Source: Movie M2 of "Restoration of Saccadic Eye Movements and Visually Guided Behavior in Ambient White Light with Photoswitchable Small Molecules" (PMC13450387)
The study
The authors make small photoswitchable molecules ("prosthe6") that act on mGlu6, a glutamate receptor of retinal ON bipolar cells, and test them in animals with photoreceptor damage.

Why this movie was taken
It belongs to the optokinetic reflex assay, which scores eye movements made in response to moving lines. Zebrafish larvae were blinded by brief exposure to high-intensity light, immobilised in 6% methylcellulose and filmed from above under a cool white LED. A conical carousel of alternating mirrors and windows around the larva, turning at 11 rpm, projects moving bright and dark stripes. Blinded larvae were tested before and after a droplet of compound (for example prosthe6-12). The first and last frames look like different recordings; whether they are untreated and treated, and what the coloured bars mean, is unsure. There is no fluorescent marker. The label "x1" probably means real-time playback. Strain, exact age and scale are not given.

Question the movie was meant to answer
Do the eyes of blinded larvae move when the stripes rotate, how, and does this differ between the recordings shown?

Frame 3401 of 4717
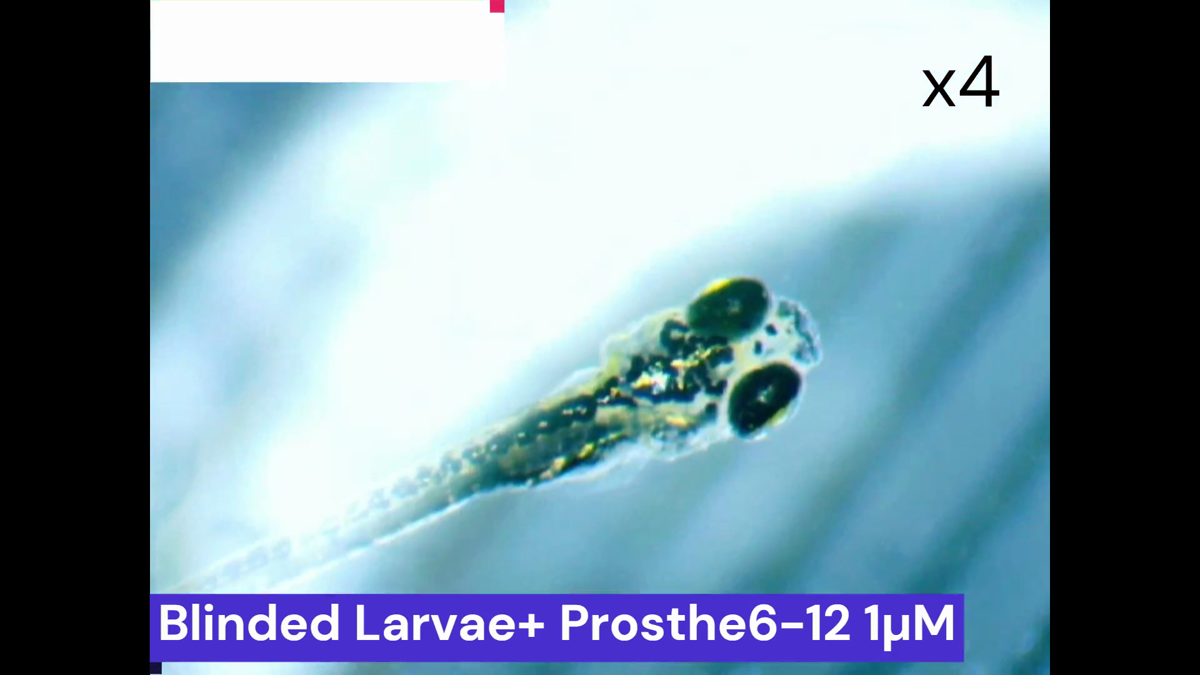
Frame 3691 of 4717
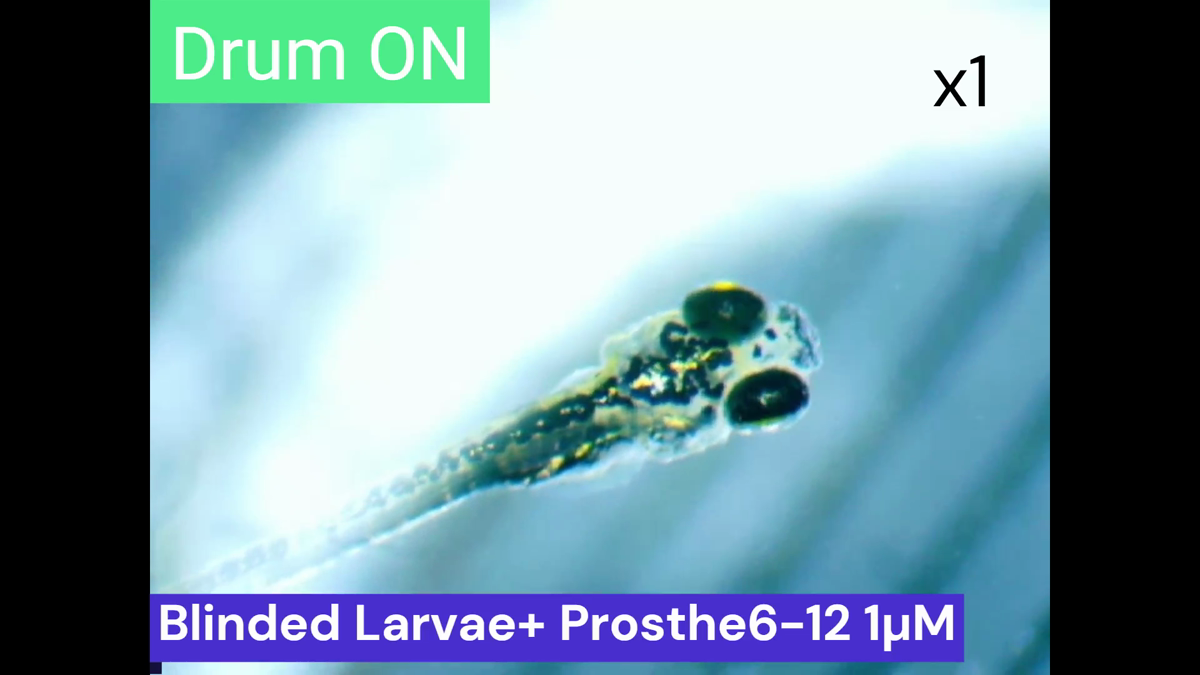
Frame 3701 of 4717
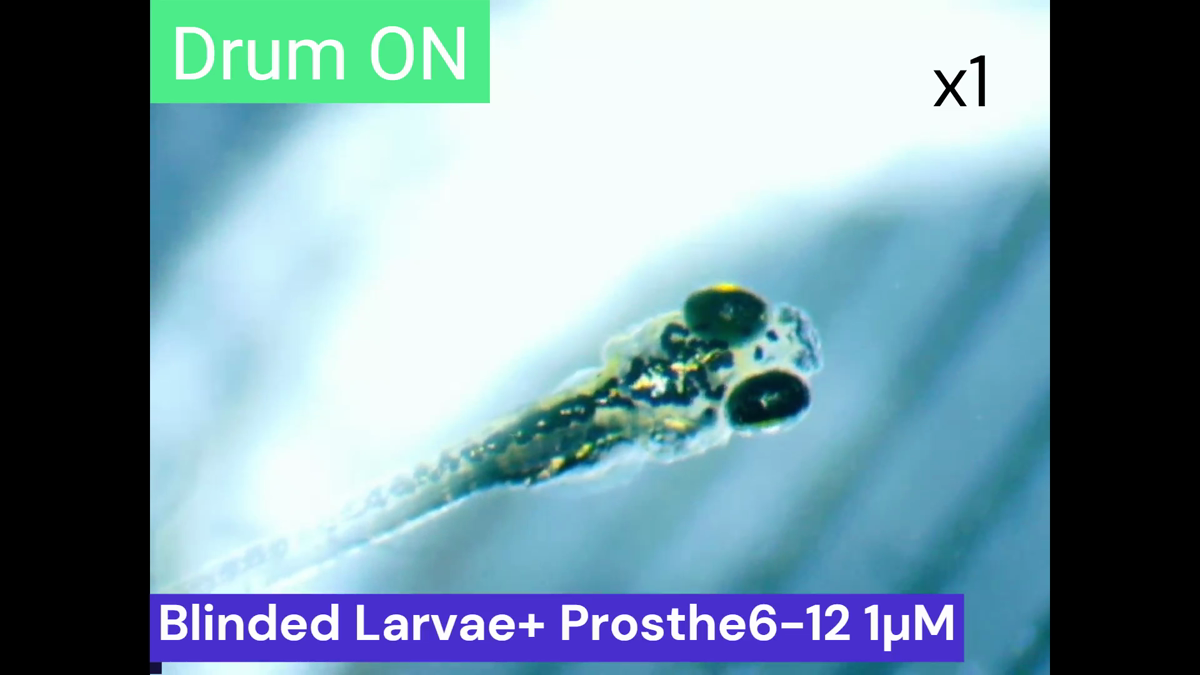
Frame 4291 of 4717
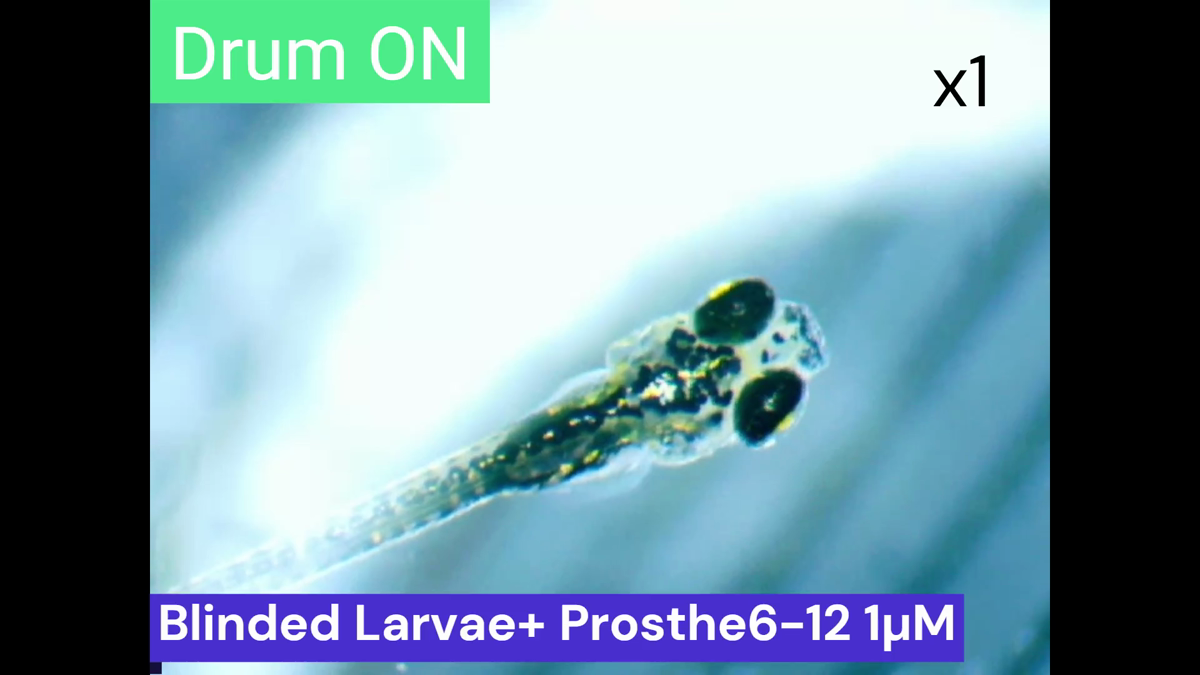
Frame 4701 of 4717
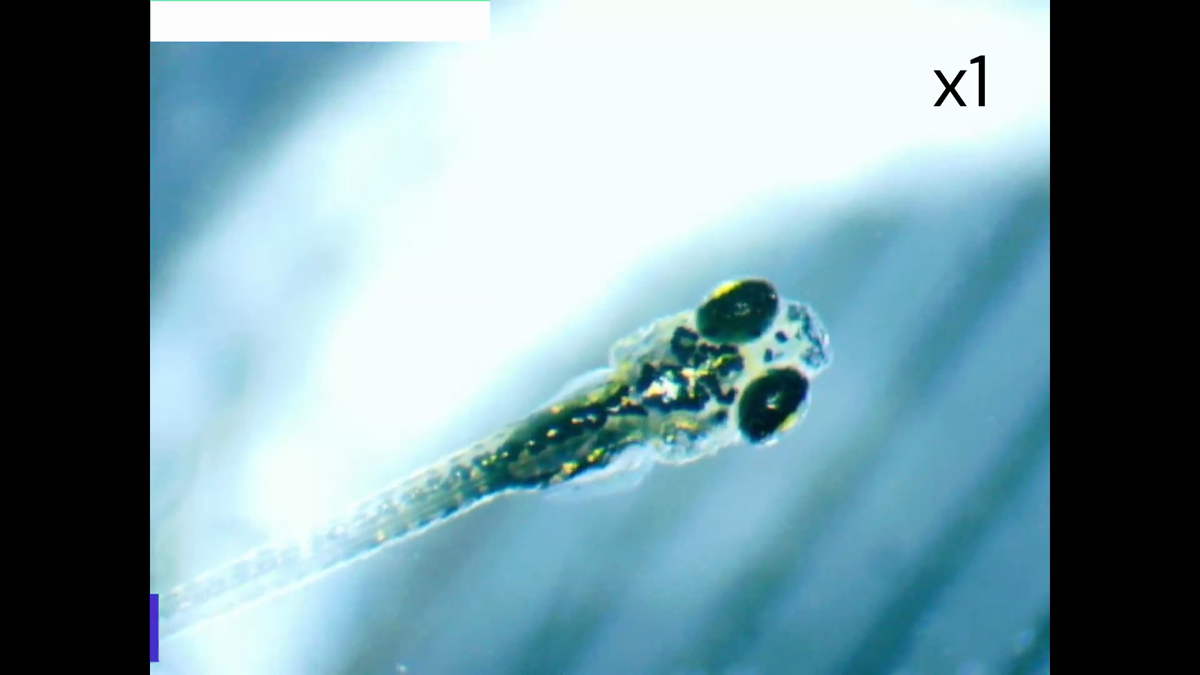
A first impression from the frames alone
Blinded larva changes from alternating gaze shifts to a one-way sawtooth after compound addition. Seen: untreated with the drum on, fast turns strictly alternated left and right. After treatment, 17 of 22 fast turns went left, several being small resets of about 10 degrees that undo a rightward slide. Known: optokinetic following gives slow phases in one direction with opposite resets, whereas spontaneous saccades in zebrafish larvae mostly alternate. Inferred: motion information probably reaches the pretectum again, perhaps through light-modulated mGlu6 in ON bipolar cells. The breakdown of alternation is stronger evidence than turn rate, which also rose with the drum off. One larva, tested in sequence, cannot separate the drug from handling or spontaneous recovery from the light exposure.

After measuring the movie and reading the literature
Treated blinded fish follows stripes, still glances around
After the drug drop, this one light-blinded zebrafish larva's eyes slide one way and snap back, as an intact fish's do when stripes turn, instead of only flicking left and right; the paper already plots that change, but not the left-right glances seen before treatment and still mixed in after it.

First, what is missing. The drum was never reversed, no vehicle-treated movie can be opened, there is one treated larva, and I could not see the stripes move. Cause and retinal mechanism are untested here.

A fish that sees a rotating pattern lets its eyes slide with it and snaps them back. A resting fish mostly flicks its gaze left, holds, then right. This larva goes from the second pattern to mostly the first.

Before treatment, with the drum labelled on, it made 9 fast turns, none of 8 repeating the previous direction. After the drop it made 22: 17 left, 11 of 21 repeats. The first reader's count is exact. Right-eye rightward drift between turns rose about fivefold, from 0.59 to 3.04 degrees per 30 frames, and image registration agrees in 6 of 6 long segments. The intact larva in Movie M1 shows the same direction, 9 of 9 turns left, drift 4.1.

The first reader leaned on lost alternation. That is weaker than it looks: sighted larvae in the dark repeat direction about 23% of the time, with smaller saccades, and significance fades if small resets are ignored. Slow drift is better evidence. It continues at far-right gaze in 5 of 5 segments, though registration found one of two checked very weak.

The movie partly tests the refuting condition. After the drop, labelled drum off, the right eye did not drift in 3 of 3 longer windows, and turns alternated. But a fourth, very short window did drift, the windows come early after the drop, and they rely on 'x4' and drum labels. The first 56 frames labelled drum on are also flat. So dependence on the stripes is likely, not shown. Turns were frequent with the drum off too, so turn rate alone is a poor measure, as the first reader said.

The source plots this change and defines its saccade as slow tracking plus reset. Its group data favour the drug over handling: vehicle did nothing significant, and an mGlu6 agonist lowered counts on average though not in every larva. Neither covers this animal.

What the paper leaves out is modest. Its Fig. 4c trace looks nearly flat before drug, yet this blinded larva made alternating turns of about 17 to 32 degrees, and kept 5 large rightward glances after drug.

Verdict: a real observation; probable optokinetic following, already reported in substance.

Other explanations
1. Handling, water motion or arousal: about 30% as contributor, about 10% as sole cause. For: roughly 4 turns in the drum-off span 2857-2921 after the drop, so turn rate rose without the drum; water motion raises eye-movement rate in larvae (PMC11499938). Against: those turns alternated; 3 of 3 longer drum-off windows lacked drift; 1% DMSO did not raise the counts in blinded larvae (Fig. S18i). Untested in this larva.

2. Residual vision or recovery from light damage: about 15%. For: weak rightward drift before treatment, in both eyes; lesion stated as dorsal and central retina; glare over head and upper eye before treatment only. Against: that drift was not clearly greater with drum on (p=0.25, few segments); vehicle group unchanged one minute later.

3. Spontaneous or drug-induced nystagmus independent of the stripes: about 10%. For: drum never reversed; window 2913-2921 drifted; drum-off windows are early. Against: 3 of 3 longer windows did not drift. Centripetal leak (PMC5050213) does not fit the one-way drift.

4. Different animal after the drop: about 5%. Pigment looks different, but a glare band covers the earlier view; a dark dorsal larva is in view right after the drop.

5. Measurement artefact: under 3%. Segmentation and registration agree in 6 of 6 long treated segments; counts hold at 2.5-5 deg; no repeated images among decoded frames.

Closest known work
Nearest: PMC13450387, the source (opened): same change, same kind of movie. Left as new: only direction repeats (0 of 8 to 11 of 21), slow-phase speed, and 5 persisting large rightward glances, in one larva.
PMC8260785 (opened): spontaneous saccades mostly alternate, 22.9% same-direction and smaller (8 vs 13 deg). So repeats alone do not prove following; 11 of 21 exceeds that rate (binomial p=0.003; 0.035 at 6 deg, 0.072 at 8 deg). Differs: dark, sighted.
PMC6910917 (opened): larvae switch from bidirectional spontaneous saccades to one-way nystagmus when gratings turn; no blinding or drug.
PMC7618497 (opened): conjugate saccades serve as optokinetic resets and as scanning; same two classes in normal larvae.
PMC5050213 (opened): centripetal drift in the dark; differs.
PMC11499938 (opened): water motion increases eye movements; handling rival.
PMC13668874 (opened): another photoswitchable drug changing larval optomotor behaviour; other target, sighted larvae in the OMR test.
Not opened, abstracts only: PMC4423780 (Opto-mGluR6, blind mice), PMC8844564 (vision returning during adult zebrafish regeneration).

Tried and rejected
- Stripe motion from background brightness: no clear drum line, drum on or off; 8-frame sampling may alias it. Not a test of whether the drum turned.
- Left eye as main readout when treated: merges with pigment.
- Automatic count of 2 repeats before treatment: tracking glitch at 1801.
- Segmentation at 2713-2777: worked at one setting, mostly failed at another and there suggested left-eye drift; replaced by registration.
- First registration: wrong seed, missed a known drift; redone with the eye re-centred and checked against 6 known segments.
- Saccades per minute: frame rate unknown, not claimed.
- Published blinded-larva switch from alternation to sawtooth: none but the source in searches 22-24, 28, 29, 37, 38.

